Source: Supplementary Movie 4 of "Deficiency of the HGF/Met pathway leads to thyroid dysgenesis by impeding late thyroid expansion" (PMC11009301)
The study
The authors follow how the thyroid takes shape in zebrafish embryos and in mice, and test what the growth factor HGF, its receptor Met and the pathways downstream of Met do in it. In zebrafish they use mutants, small-molecule inhibitors and live imaging.

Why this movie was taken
It is the live imaging of an embryo treated with U0126, an inhibitor of MEK, the kinase that activates ERK in the MAPK pathway. The embryo is Tg(flk1:GFP;tg:mCherry): green marks blood vessels, red marks the thyroid cells. Single panel, ventral view, anterior to the left. Imaging began at 60 h post-fertilisation and is stated to cover 12 h; the printed clock runs from 0 to 12 h 40 min over 20 frames, which works out at about 40 min apart if evenly spaced. Scale bar 30 µm. There is no untreated embryo in this file. The inhibitor dose for this movie is not stated.

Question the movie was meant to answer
With MEK inhibited, what do the position, shape and extent of the thyroid do over this period, relative to the nearby vessels?

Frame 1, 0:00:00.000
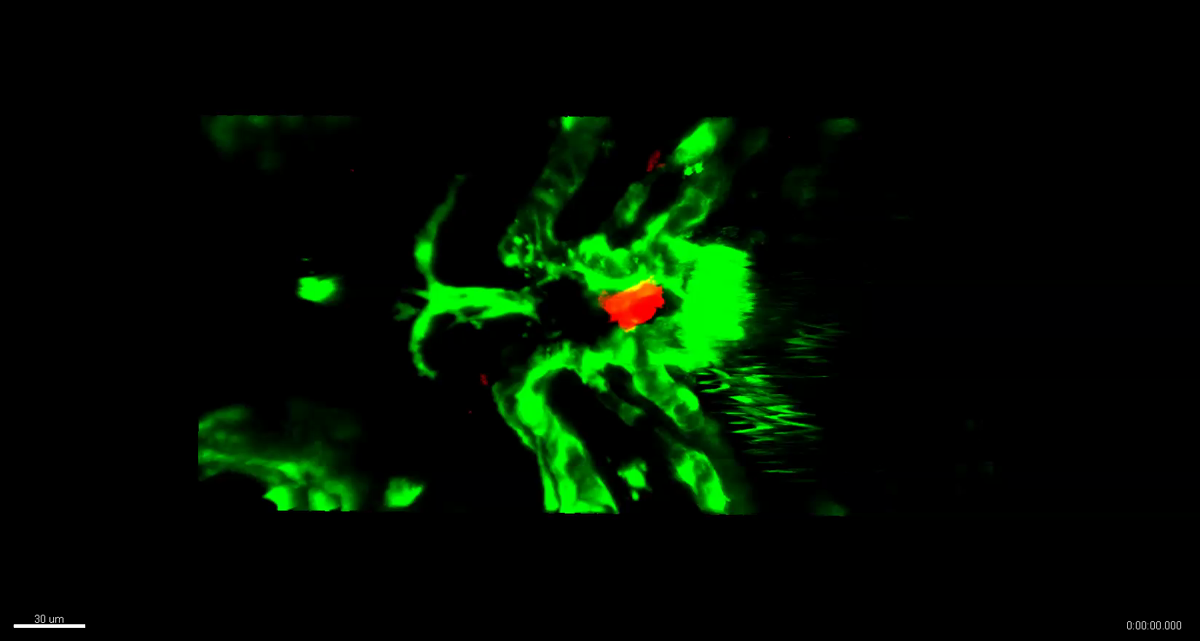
The thyroid is a single compact cluster of tg-expressing cells on the ventral midline, nested between the vessels of the two sides and just anterior to an intensely flk1-positive mass, probably the cardiac outflow region. Heartbeat probably produces the streaking there. The cluster is about 27 µm long and 24 µm wide, with a blunt, uneven outline. Its tg:mCherry signal shows that these cells already have thyroid identity, so what is being tested now is shape and position.

In other zebrafish work, the primordium is globular beside the outflow tract at 48 h, sends protrusions in all directions from about 55 h, and by 72 h spreads along paired hypobranchial arteries as an inverted Y (PMC8091578). A review describes posterior spread along the midline and ventral aorta (PMC8213386), and this study's authors expect caudal expansion. In the study's untreated wild type, of another reporter line, the thyroid at this age is already roughly 45–55 µm long, with two limbs reaching back and a thin point forward. Compaction may therefore predate this recording, although when U0126 was added is not stated. HGF can activate Met, and MEK–ERK is one route from Met to motility, proliferation and altered adhesion; U0126 blocks MEK in every tissue, endothelium included.

Here the pharyngeal arch vessels extend laterally, and a forked midline vessel, possibly the forming hypobranchial artery, lies anteriorly across a vessel-poor gap. Thyroid and endothelial signals overlap at the cluster's lateral edges, suggesting close apposition, although a projection could also superimpose them.

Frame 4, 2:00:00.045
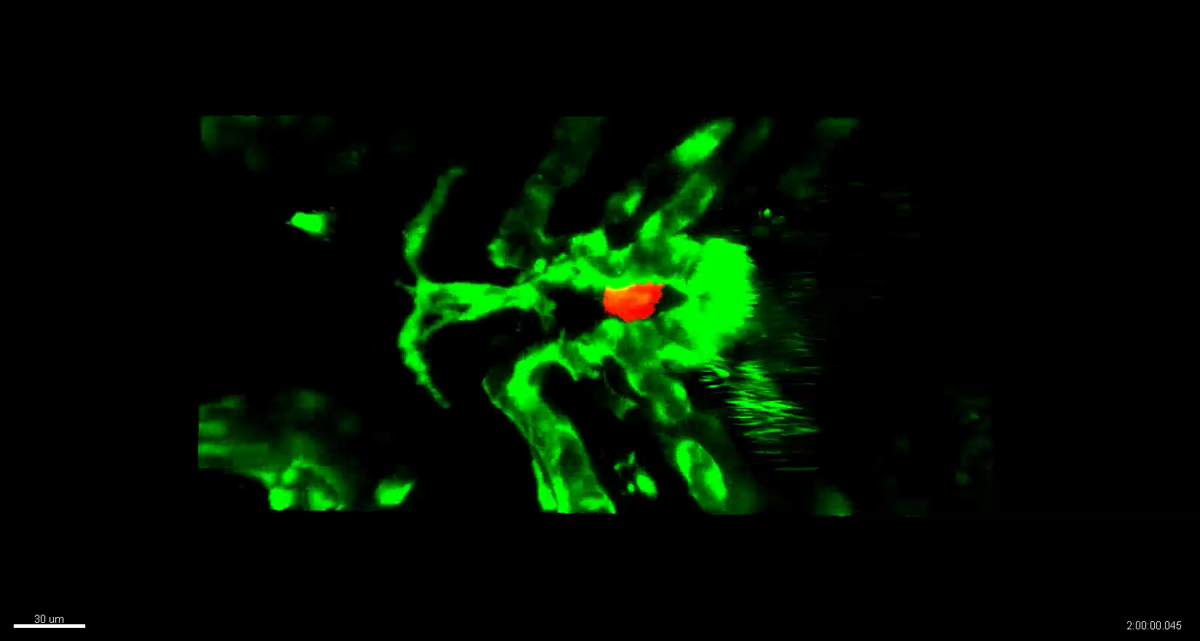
The endothelium remodels while the thyroid stays put but draws in. The forked midline vessel extends posteriorly and, within the first 80 minutes, its signal becomes continuous with the vessels on one side, partly bridging the gap ahead of the thyroid. This is probably sprout contact and anastomosis, although a projection cannot prove a joined vessel or flow. One fork branch lengthens by roughly 10 µm, mostly in the first 40 minutes, while short side processes come and go and a strand encloses a small gap beside the midline trunk.

Endothelial cells can therefore still move in U0126. In other work, ERK is needed for sprouting, proliferation and migration of endothelial cells (PMC8175085), so inhibition may be partial here, or this remodelling may need less ERK; the movie has no ERK readout.

The tg-expressing cluster narrows from about 24 to 17 µm across while its length stays near 25 µm, so its projected area falls by about 15%. Its flank edges pull in and smooth, and a point a few micrometres long appears at a posterior corner at 1:20 and has shortened by 2:00. The cells are probably packing closer or shifting in depth. They send no lasting limb forward or back, but two hours is too short to call this a block.

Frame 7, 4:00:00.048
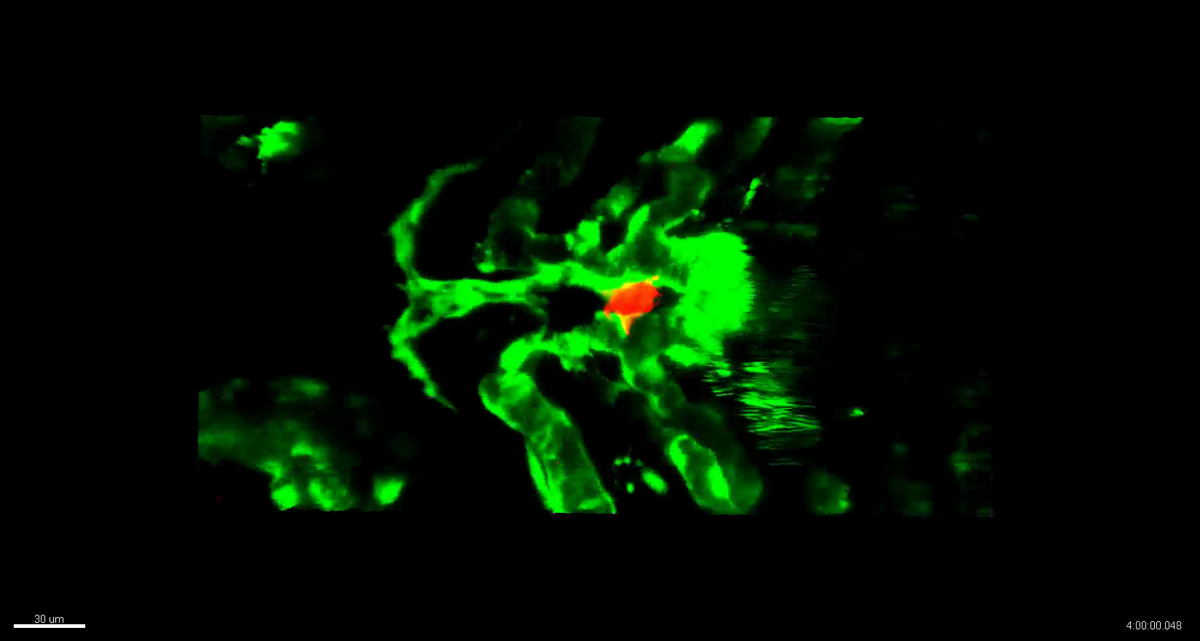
The thyroid cluster, which had been drawing in, now reaches out sideways without lengthening. A tg-expressing point appears on one flank by 3:20 and reaches about 6 µm by 4:00, wedging in beside the vessels there, while the opposite posterior corner also sharpens against its neighbouring vessel and a small hook begins at the anterior corner. The body remains roughly 23–25 µm long and has shifted neither forward nor back.

The flank point is probably one edge cell protruding, or being pulled, along endothelium to which it adheres. Its overlap with flk1 signal fits contact but does not prove it. Such a small shape change could use Rac- or PI3K-driven actin, or residual ERK activity, so thyroid cells are not frozen in U0126.

Meanwhile, the endothelium consolidates its earlier bridge. The beaded link between midline trunk and lateral vessels becomes a smooth, continuous band by 2:40 and stays so to 4:00, supporting an anastomosis, though flow remains unshown. The fork branch that lengthened earlier has nearly stopped. A vessel link therefore runs beside the anterior gap, yet no thyroid cells have entered it.

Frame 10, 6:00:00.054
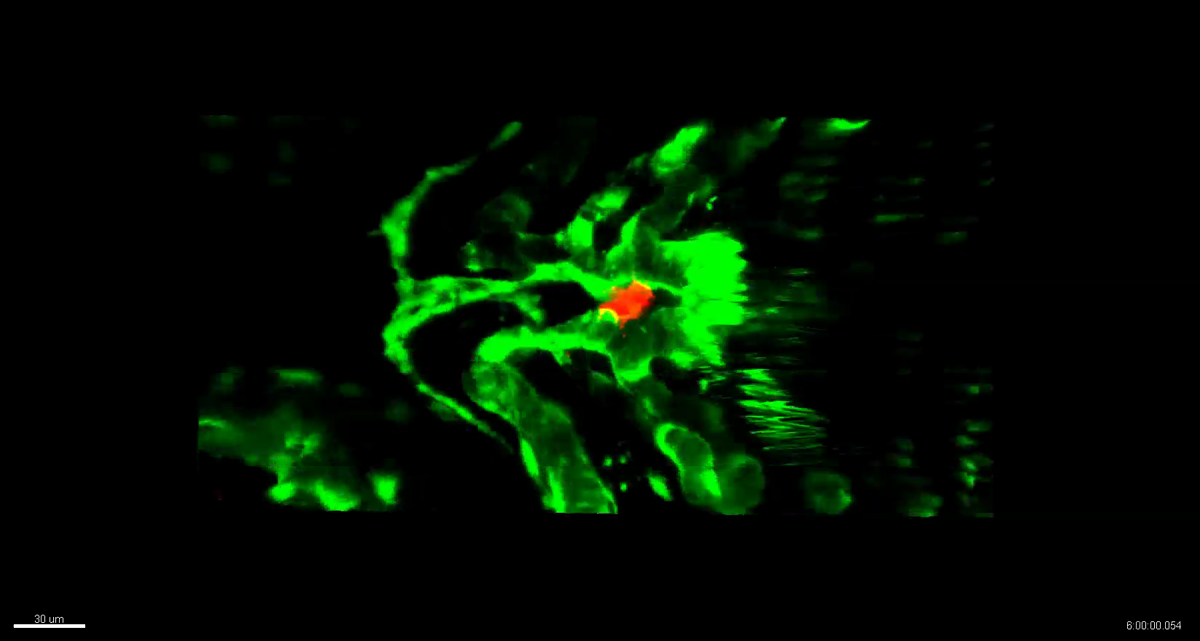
The thyroid's sideways protrusion proves transient. The flank point persists through 4:40, thins to a narrow spike by 5:20, and by 6:00 is a short stub with a faint speck beyond it, so the cell probably retracted or shed its tip rather than leading others outward. From 4:40 the hook at the anterior flank corner cups a small flk1-positive bulge, suggesting local moulding against endothelium. The body stays about 23–25 µm long without shifting forward or back, but its projected area keeps falling, by nearly a fifth in these two hours, so it is becoming smaller as seen from below rather than spreading.

The endothelium keeps advancing. The fork branch I described as nearly stopped resumes growth, adding about 25–30 µm, roughly half of it in the last 40 minutes, and its thin tip runs beside an arch vessel. A second midline process thickens toward the still-unbridged side without a clear lasting junction. On the bridged side, the most anterior arch vessel has dimmed since the start, perhaps by regressing or moving deeper. Vessels can therefore extend in this treated embryo while the thyroid does not; without a vehicle control or ERK readout, MEK dependence remains inferred.

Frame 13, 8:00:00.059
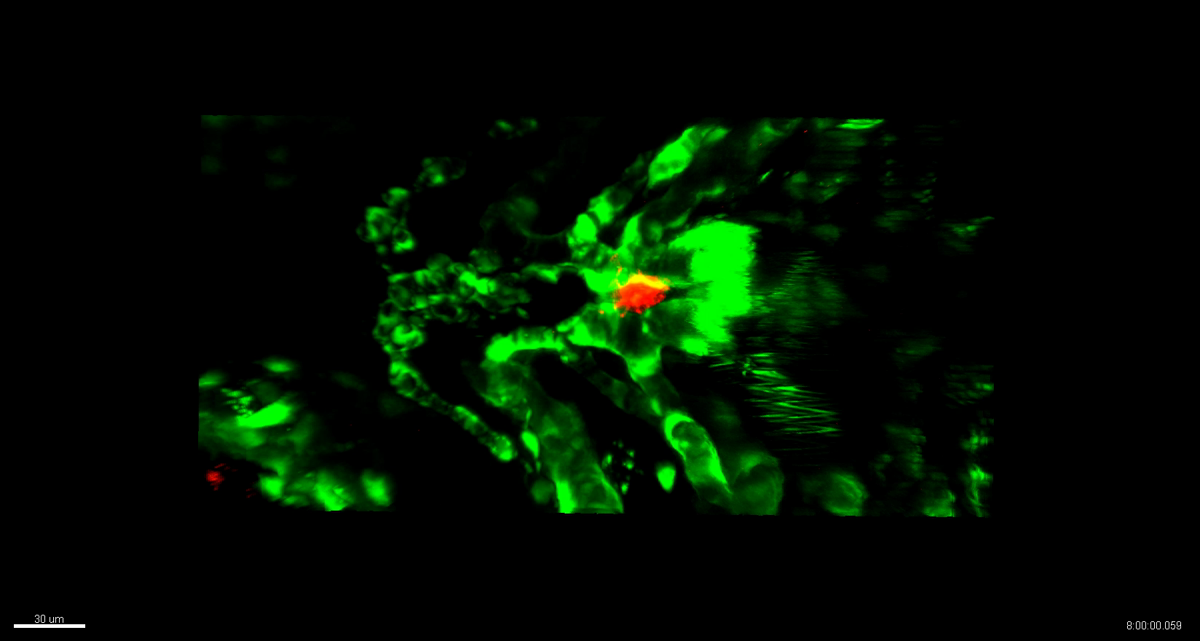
The anterior endothelium abruptly loses its smooth, continuous form. The midline vessel and its forks are still smooth at 6:40, but by 7:20 they are beaded and dimmer, and by 8:00 they are chains of rounded, ring-like bodies with gaps between them, still along the old vessel path. The bridge to the lateral vessels thins by 7:20 and is broken by 8:00. The long fork branch first lengthens beside the arch vessel to 7:20, then its end turns blunt and lies about 15 µm farther back. The cells may be rounding and blebbing, with or without dying, or their lumens may be swelling into separate compartments; no nuclear or death marker tells these apart. Most wider arch vessels persist, although the most anterior one on the bridged side is now barely visible. Continued streaking suggests the heart still beats.

Lower ERK signalling could destabilise the newest, thinnest vessels first. Drug toxicity, phototoxicity or poor flow could do the same.

The thyroid body stays about 23–24 µm long, now ragged. The hook at one anterior corner is replaced by a detached tg-positive speck, and a thin process rises from the opposite anterior flank. Its shift of a few micrometres posteriorly is mostly shared by neighbouring tissue. From here, failure to spread may reflect general damage or unstable vessels, not only MEK inhibition within thyroid cells.

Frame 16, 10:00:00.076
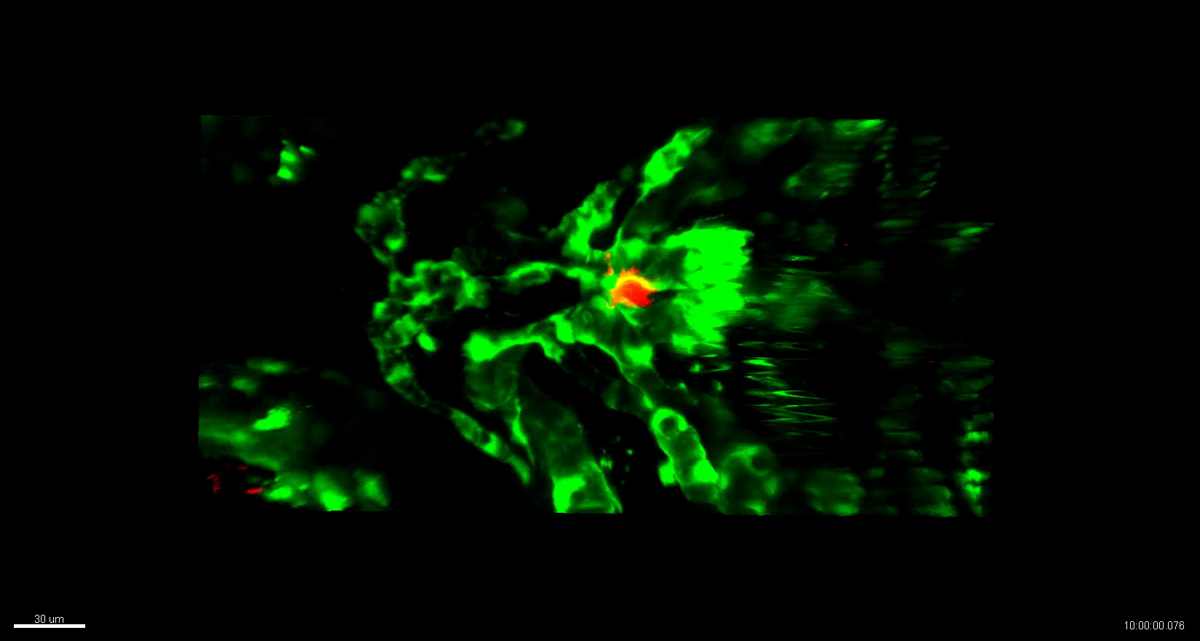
The anterior endothelium partly rebuilds. The midline vessel and forks are still beaded at 8:40, but by 9:20–10:00 flk1-positive walls join more smoothly around hollow spaces, and one fork regains a thin strand to the trunk. That the material stays on the old path and reconnects suggests that many of the rounded bodies were living cells or lumen compartments rather than debris. Recovery is incomplete: the trunk remains lumpy, and the strand toward the thyroid region is faint and not fully continuous at 10:00. The long fork branch regains about 10 µm of the reach it lost. Flow is not shown. A few bright bodies between trunk and arch vessel could be debris or moving cells.

The thyroid does not follow. Its body compacts to roughly 19–20 µm, mainly from the posterior side, and its projected area drops by about a sixth. The thin process at its anterior flank brightens into a rod reaching 8–9 µm from the body, but from 8:40 a gap of about 2 µm separates it, so it may be a cell pulling away, a shed fragment, or a process whose neck is too thin to see. Partly recovered vessels weaken permanent vessel loss as the explanation. That fits a MEK requirement for spreading without proving that it lies within thyroid cells.

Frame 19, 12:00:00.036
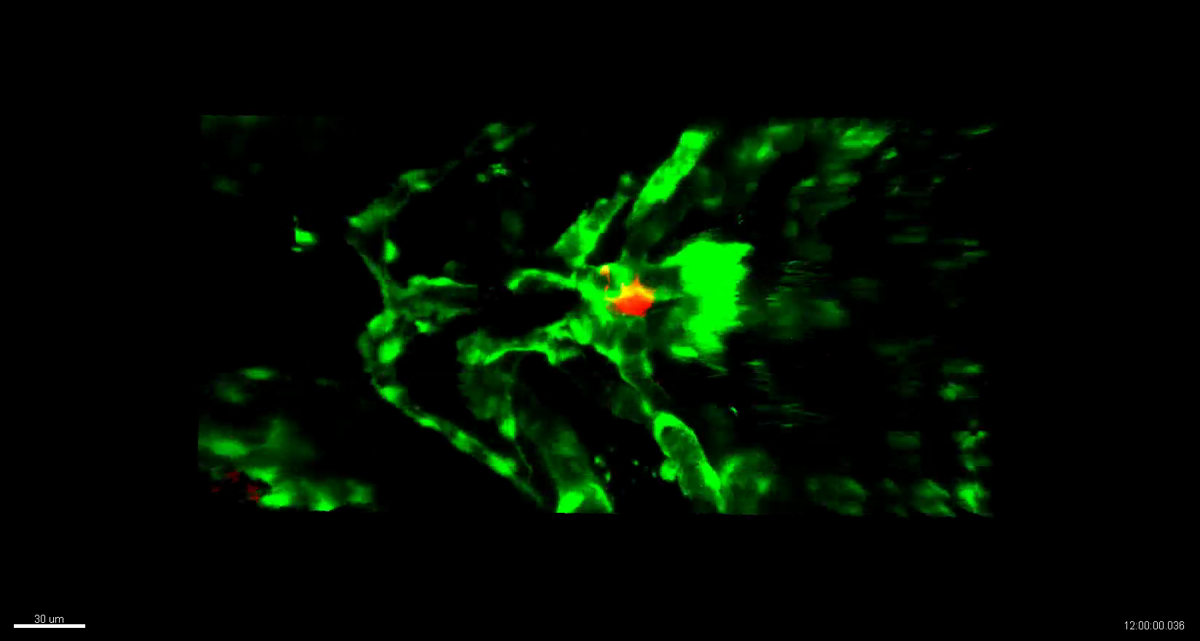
The midline link reconnects and then parts. The strand from the trunk toward the thyroid is continuous at 10:40, has opened by about 5 µm at 11:20, and both ends draw back to leave roughly 13 µm by 12:00. The trunk keeps most of its breadth but loses its ring-like segments, becoming a faint sheet between two thin walls. The forks turn into narrow cords carrying cell-sized swellings, and the anterior arch vessel beside the long branch also fades. Lumen collapse and retraction could produce this. In the zebrafish midbrain, pruned segments first have slower, more variable flow (PMC3419171), and weaker MEK–ERK signalling could contribute. The streaking behind the outflow region fades too, so a weaker heartbeat is possible, but signal dims broadly by 12:00 and focus could explain part of this. The long fork branch still reaches about 10 µm farther, alongside the arch vessel.

The thyroid remains a compact body about 19–20 µm long, and its projected area falls further. The separate flank process becomes a small tg-positive bulb with a thin tail, curving around an flk1-positive bulge, perhaps a cell straggling along endothelium. The body pushes out a second point on the same flank at 10:40–11:20, reduced to a small peak by 12:00. Local protrusion therefore continues, but the group does not spread in any direction.

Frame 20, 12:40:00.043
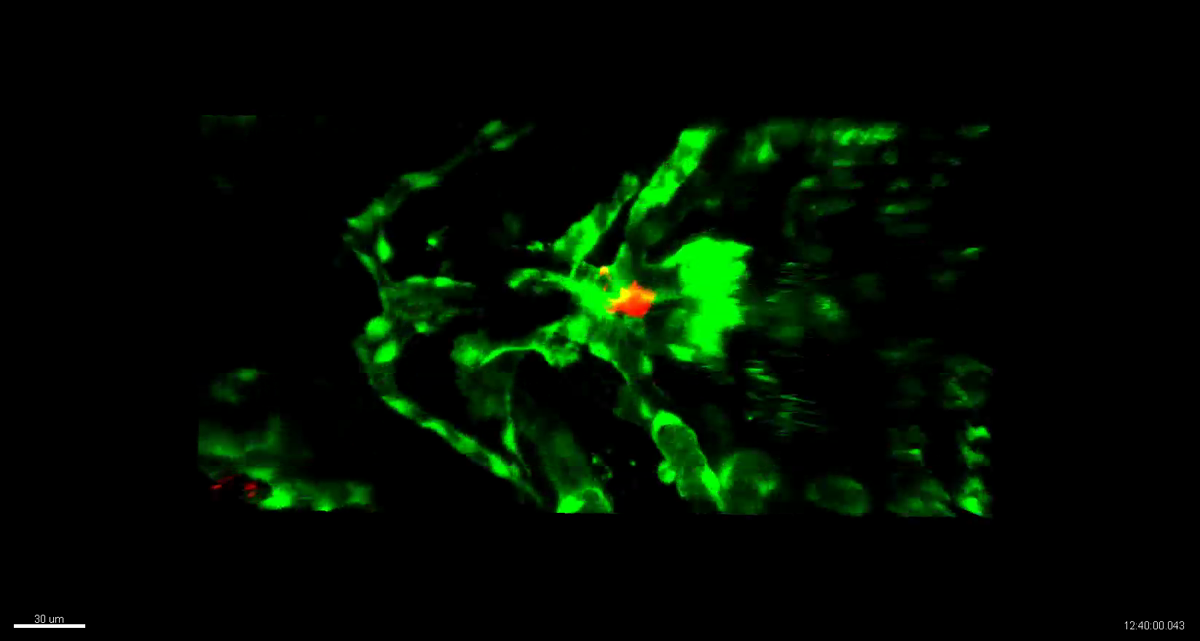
The thyroid ends as a compact midline group beside the outflow region that never spread, and it is smaller than at the start. Its body is about 20 µm long and 16 µm wide, against about 27 by 24 µm, and its projected area is roughly halved. Cell loss, tighter packing, tilt or dimming could all contribute; cell number is not readable here. The flank bulb stays beside the flk1-positive bulge, but its tail is now faint and broken, so the straggling cell or fragment remains apart from the group.

The endothelium changes only locally. The gap in the midline link holds at about 15 µm, so that parting has not reversed in this interval. On the opposite side, short processes near the thyroid now enclose a small loop, perhaps a new contact or lumen. Some streaking persists behind the outflow region, so the heart probably still beats.

Over 12 hours, thyroid cells kept tg:mCherry signal and local protrusion without collective spreading. In this study's untreated wild type, the thyroid reaches about 100 µm by the same age, with a forward body and two limbs looping back. The contrast fits a MEK requirement, but unstable vessels, general toxicity and the absence of a vehicle control leave open whether it lies in thyroid cells.

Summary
The thyroid starts as a compact tg-expressing group beside the cardiac outflow region. In other zebrafish work it spreads between 2 and 3 days along the hypobranchial arteries as an inverted Y (PMC8091578) or posteriorly along the midline and ventral aorta (PMC8213386). HGF–Met can act through MEK–ERK, which U0126 blocks throughout the embryo.

Here the group never spreads forward or back. It is about 27 by 24 µm at 0:00 and narrows to 17 µm across by 2:00. It extends one flank point at 3:20–4:00, loses most of it by 6:00, roughens by 8:00 and is 19–20 µm long from 10:00. Its projected area roughly halves over the movie. A tg-positive process on the opposite, anterior flank separates from the body by 8:40 and ends as a small bulb along endothelium.

The endothelium is far more dynamic. The midline vessel links to one side in the first 80 minutes, and one fork branch lengthens to run beside an arch vessel. Anterior vessels become beaded chains at 7:20–8:00, with the link broken and the branch withdrawn, partly regain continuous walls by 9:20–10:00, then thin and fade. The midline link is whole at 10:40, parts at 11:20 and remains open at the end.

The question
With U0126 present, the thyroid stays at the midline just anterior to the outflow region, with no meaningful net shift. It becomes smaller instead of expanding, apart from small flank protrusions. Frames 0:00, 4:00, 8:00 and 12:40 show this. It remains close to its flanking vessels, while the anterior forked vessel ends up farther away.

The study's untreated wild type, filmed with another reporter, lengthens over the same ages from roughly 45–55 to 100 µm, with two limbs looping back. Failure of such spreading, including the caudal spread the authors name, is therefore clear. The wild type already had limbs at 60 h, so part of the difference may predate this recording. The study's met mutant also stays mainly compact, but its projected area grows, so the shrinkage here is not simply the met phenotype.

The movie answers only partly what MEK inhibition does. It is one embryo, with no vehicle control, no ERK readout and a systemic drug. Vessel instability after 6:40 also leaves general toxicity or indirect vascular effects possible.

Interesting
First, the vessels bead and then partly recover (7:20–10:00). Endothelial cells may have rounded reversibly, or lumens swollen and collapsed as pressure changed. The sequence is clear, the cause uncertain. Membrane and nuclear endothelial reporters, a death marker and flow imaging, with vehicle and imaging-only controls, would separate these.

Second, the fork of the midline vessel moves roughly 15–20 µm anteriorly while the thyroid stays, so the distance to this possible guide widens. Arch vessels shift forward too, by less, so pharyngeal growth may carry the vessel away from the thyroid. I am moderately confident of the separation, less of its cause. Tracking cartilage, endoderm and thyroid together, and blocking MEK only in thyroid cells, would test it.

Third, the thyroid's projected area falls by about half while a tg-positive bulb separates at its flank. Cells may compact, die or straggle along endothelium; bleaching, tilt or late dimming could also shrink the signal. The fall is clear, its cause is not. Nuclear-labelled thyroid cells, counted in three dimensions with a death marker, would decide.

